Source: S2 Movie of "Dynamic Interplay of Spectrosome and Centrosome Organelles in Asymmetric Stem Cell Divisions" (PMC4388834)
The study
The authors film Drosophila testes live and track two organelles, the spectrosome (a spherical cytoskeletal organelle) and the centrosome, in male germline stem cells (GSCs), which surround the hub cells of the niche at the testis tip. They compare controls with mutants lacking centrosomes (DSas4) or the spectrosome (hts).

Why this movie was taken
It is the control, a heterozygous DSas4-mut/+ GSC, for comparison with DSas4-mut GSCs. Single grayscale panel. The caption does not name the markers; from the methods they are probably Short Adducin-GFP (spectrosome) and α-tubulin-GFP (cell outlines, mitotic spindle), both in the same channel. Red arrowhead: spectrosome; magenta asterisk: hub cells; yellow dashed line: outline of the germline cell being followed. The marks are not on every frame. In the paper's terms, apical means the side of the GSC facing the hub, basal the opposite side. Z-stacks are overlaid into one image. The printed clock reads 112 min at the last frame; the exact interval is not given for this movie (1 to 2 min or 8 min in the methods). No scale given.

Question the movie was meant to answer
Where is the spectrosome in a control GSC relative to the hub, and does its position change over time?

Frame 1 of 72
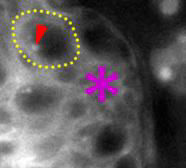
At the testis tip, a small cluster of hub cells holds and signals to the germline stem cells (GSCs) around it. From other work, E-cadherin junctions anchor GSCs to the hub, while hub-derived Upd and BMP-family signals help maintain them. The GSC normally keeps one centrosome at the apical, hub-facing cortex and moves the other to the opposite side. The spindle then points toward the hub, so one daughter stays in the niche and the other is displaced to become a gonialblast. The spectrosome, a sphere rich in adducin and spectrin, is inherited through these divisions, but how its position relates to the centrosomes is less clear. This DSas4-mut/+ cell should still build centrosomes, giving a baseline for the mutants that lack them.

The outlined GSC is in interphase: its large, round nucleus still excludes the probable α-tubulin-GFP, which fills the surrounding cytoplasm, and no spindle is present. Its spectrosome, probably marked by Adducin-GFP, is a small, faint spot in the cytoplasm beside the nucleus, on the flank turned away from the hub. The spectrosome therefore starts basal to lateral rather than apical. Later frames will test whether it stays there. The centrosomes cannot be identified here.

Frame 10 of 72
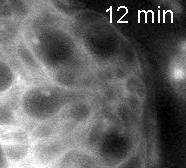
The GSC remains in interphase through 12 min, and its spectrosome stays beside the nucleus on the basal side. The nucleus still excludes tubulin and no spindle has formed. The spectrosome shifts slightly along the nuclear flank, from nearly lateral to more directly opposite the hub. The tissue drifts and the focus varies, so this small shift may not be active movement, but the spectrosome clearly makes no excursion to the apical side.

A neighbouring cell, probably also a germ cell, contains a similar bright spot, plausibly its own spectrosome. That spot moves steadily across one side of its nucleus, from the end away from the hub to slightly past the middle. If it is a spectrosome, the organelle is not rigidly fixed in interphase. Microtubule-based pulling or rotation of the nucleus with its surrounding cytoplasm could move it, though a rolling cell would look similar. These frames cannot separate those causes or show whether centrosomes are involved.

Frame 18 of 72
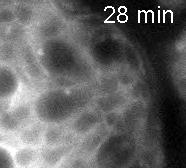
The GSC is still in interphase at 28 min and keeps its spectrosome on the basal side. The probable Adducin-GFP spot travels with the nucleus as the tissue drifts, staying beside the end turned away from the hub with only small wobbles. This suggests that the organelle is held near the nucleus, perhaps by microtubules or crowded cytoplasm, although tracking alone cannot identify a tether. With no spindle present, division is not yet repositioning it.

Another large cell beside the hub, across from the followed one and probably a GSC, appears to enter mitosis. Between 18 and 22 min its dark nuclear region pales and spreads by roughly a third, and it stays that way to 28 min. Cytoplasmic fluorescence flooding a nucleus whose envelope has become permeable would do this, though a shift in depth could contribute.

The neighbouring germ cell's presumptive spectrosome advances farther toward the hub, mostly between 12 and 18 min, then lingers near the hub-facing shoulder of the nucleus. The elongated nucleus keeps its orientation, which weakens simple in-plane rolling and fits movement of the organelle around the nucleus somewhat better. Rotation out of the plane remains possible, and the spot's identity is unconfirmed.

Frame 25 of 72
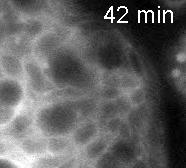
The GSC stays in interphase to 42 min, and its spectrosome is still basal. The nucleus continues to exclude tubulin and no spindle has formed. As the tissue drifts, the probable Adducin-GFP spot wobbles only slightly along the basal flank. Between about 32 and 38 min it lies along a bright streak there, which could be microtubules or cytoplasm squeezed between the nucleus and the cell edge. Either could help hold the spectrosome, but the streak is not proof of a tether.

The neighbouring germ cell's presumptive spectrosome dims after 30 min but can still be followed. It leaves the nuclear shoulder at about 32 min and reaches the hub-facing end of the nucleus by 34 to 38 min, so it has gone from basal to apical without a spindle. The nucleus looks rounder by 42 min, so the cell has probably turned or shifted in depth, which keeps rotation open as part of the explanation.

The cell across the hub that paled earlier now appears to finish dividing: by 36 to 38 min its single enlarged pale region is replaced by two darker nuclear regions with a constriction between them, about 16 min after it paled. One lies partly out of view, so this is probable rather than certain.

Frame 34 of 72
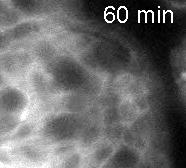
The GSC remains in interphase to 60 min and keeps its spectrosome basal: the tubulin-excluding nucleus is intact, no spindle forms, and the probable Adducin-GFP spot stays against the flank opposite the hub. It is compact at 48 min but merges into bright cytoplasm by 60 min as the image softens, so its exact position is then uncertain. An hour without an apical excursion suggests that this position persists in interphase, although tracking cannot say what maintains it.

The neighbouring germ cell behaves differently. Its presumptive spectrosome, already on the hub-facing side, brightens again and stays at or just beyond the nucleus's apical end from 44 to 52 min, then is lost. It has therefore lingered there for over ten minutes, so interphase position can vary between neighbours, or the cell has turned.

A second cell at the testis tip, between the hub and the outer sheath and probably a germ cell, appears to enter mitosis. Its dark, compact nucleus, still distinct at 46 min, is replaced by 48 min by a larger, paler region that persists to 60 min, the same change seen in the cell across the hub before it split.

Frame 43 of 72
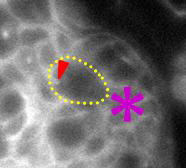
The GSC is probably entering mitosis at 76 min, with its spectrosome still basal. Through 74 min its nucleus is a compact, tubulin-excluding disc of steady size. At 76 min a paler zone, about a third larger and drawn out toward the hub, surrounds a darker core, as expected if the nuclear envelope is becoming permeable and cytoplasmic fluorescence is entering. The outlined cell reaches the hub at one end with its marked spectrosome near the other. The probable Adducin-GFP spot is distinguishable again by 62 min, so its blending at 60 min was probably a loss of focus rather than dispersal.

Between 66 and 72 min the spot lies at or near the end of a bright streak along the basal flank of the nucleus. A narrow, tubulin-poor profile, possibly a somatic cyst-lineage nucleus, sits just beyond it. That favours cytoplasm confined between two nuclei over a microtubule bundle, but does not exclude one.

The germ cell at the testis tip appears to have divided: its enlarged pale region gives way by 66 min to two dark nuclei, about 18 min after it paled. From 68 min a bright bar lies between them, fitting central-spindle microtubules and supporting tubulin as part of the label.

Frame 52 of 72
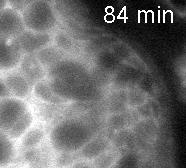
The GSC is in mitosis from about 78 to 84 min, and its spectrosome remains basal at the onset. The darker nuclear core is gone by 78 min, leaving a single enlarged, evenly pale zone elongated toward the hub. Nuclear and cytoplasmic contents have probably begun to mix, so this is no longer an interphase nucleus. A faint brighter band along the long axis of the zone could be a spindle directed at the hub, but it is too weak to identify, and neither centrosome is visible. The authors place the spectrosome at the basal edge at 82 min; at 84 min only bright cytoplasm can be made out there, and no comparable spot appears on the apical side. Elongation toward the hub therefore develops with the spectrosome at the opposite end.

The small tubulin-poor profile just basal to the GSC broadens from a narrow sliver into a rounder body. It is probably the same somatic cyst-lineage nucleus moving or turning into view as the dividing cell changes shape. The spectrosome keeps its side meanwhile, so the basal position probably does not depend on one fixed arrangement of neighbours.

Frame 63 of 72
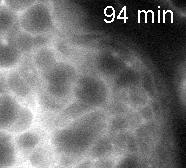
The GSC divides along the axis toward the hub. A single enlarged pale region is still present at 88 min, but by 90 min two smaller, round nuclei occupy its place, with tubulin-rich cytoplasm between them by 92 min. One daughter borders the hub and the other lies basal, as expected for a self-renewing GSC and a gonialblast, though fate is not shown here. From the paling at 76 to 78 min to two nuclei at 90 min, mitosis took about 12 to 14 min, similar to the two earlier divisions beside the hub. The orientation fits a centrosome-directed spindle, but neither spindle poles nor centrosomes can be made out.

Between 82 and 86 min the authors' marked spectrosome shifts sideways along the basal edge, by roughly a third of the earlier nuclear diameter, without turning apical. At 92 min they mark it at the far flank of the basal daughter. This suggests that it stayed basal and went to the displaced cell, although the spot itself is not clearly resolved. Abscission cannot be judged.

The neighbouring germ cell's nuclear region also lengthens toward the hub by 94 min; this could be an approaching division or a change in depth.

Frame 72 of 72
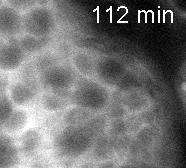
The daughters settle into interphase: two round nuclei that exclude tubulin persist side by side to 112 min, one nearer the hub, and the hub-side nucleus grows by roughly a fifth between 94 and 102 min, as nuclei do when they re-form. A compact bright spot lies in the gap between them from about 96 to 112 min. It is probably the midbody or intercellular bridge, which would mean the daughters are still connected; in other work, male GSCs pause cytokinesis with a bridge to the daughter before abscission (PMC11190578). Cytoplasm pinched between the two nuclei, or spectrosome material gathered at the bridge, could look similar, so abscission remains open.

The neighbouring germ cell does not divide. Its nuclear region lengthens and shortens between 94 and 110 min and remains a single body, which favours tilt or a depth change over the approaching division I raised earlier. Smaller, paler profiles become clearer between germ cells from 98 min, probably somatic cyst-lineage nuclei shifting into view.

The spectrosome cannot be placed with confidence in these unmarked frames, so its inheritance rests on the earlier annotation. As a baseline, it was basal from interphase into mitosis. Centrosomes were never identified, so the movie alone does not show that they set that position.

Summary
Hub cells form the niche at the testis tip and, from other work, hold germline stem cells (GSCs) by adhesion and maintain them with signals. A centrosome kept on the hub side normally orients division so that one daughter is displaced. The followed DSas4-mut/+ GSC stayed in interphase to about 74 min, its nucleus excluding the probable α-tubulin-GFP. Its spectrosome, probably marked by Adducin-GFP, stayed beside the basal flank of the nucleus, wobbling slightly as the tissue drifted. Meanwhile, a neighbouring germ cell's presumptive spectrosome moved from the basal to the apical side of its nucleus by 34 to 38 min and stayed there to about 52 min.

At 76 to 78 min the GSC's nuclear region enlarged and paled, marking probable mitotic entry, and by 90 min two smaller nuclei lay along the axis toward the hub, one near the hub and one basal. Two other probable germ cells beside the hub went through the same sequence, about 20 to 36 min and 48 to 66 min. A bright spot, probably a midbody or bridge, lay between the GSC's daughters to 112 min. Spindle poles, centrosomes and abscission were never resolved.

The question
Partly answered. In this control GSC the spectrosome lay away from the hub, lateral to basal at first (frame 1) and clearly basal afterward (frames 10, 18, 25 and 43). It shifted a little along the nuclear flank but was never seen to visit the apical side, through interphase and into mitosis at about 82 min. Around 60 and 84 min (frames 34 and 52) it blended into bright cytoplasm and could not be placed exactly. The authors' arrowhead moves sideways along the basal edge between 82 and 86 min and marks the basal daughter at 92 min (before frame 63), but I could not resolve the spot independently, and it cannot be placed with confidence at 112 min. One cell cannot show how typical this is, nor that centrosomes set the position.

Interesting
1. The neighbour's spot crosses from basal to apical without a spindle. Spectrosomes may be mobile in interphase and differ between germ cells. Confidence is low to moderate: its identity is unproven, and the cell may have turned. Two-colour 3D tracking with a nuclear mark would separate organelle movement from rotation, and brief microtubule depolymerisation would test transport.

2. The displaced daughter may inherit the whole spectrosome at first. The hub-side daughter would then have to build a new one or receive material through the bridge, where the spot between the daughters lies. Confidence is low, because the spectrosome was unclear after division and the spot between the daughters may be only a midbody. Photoconvertible Adducin with a midbody marker would separate old from new material and show any transfer.

3. A probable somatic cyst-lineage nucleus broadens beside the GSC (72 to 84 min), overlapping the GSC's entry into mitosis, while the spectrosome stays basal. Cyst cells may confine germ-cell cytoplasm without fixing the organelle's position. Confidence is low, as the nucleus may only have turned into view. Marking cyst-cell membranes and ablating a single cyst cell would test this.

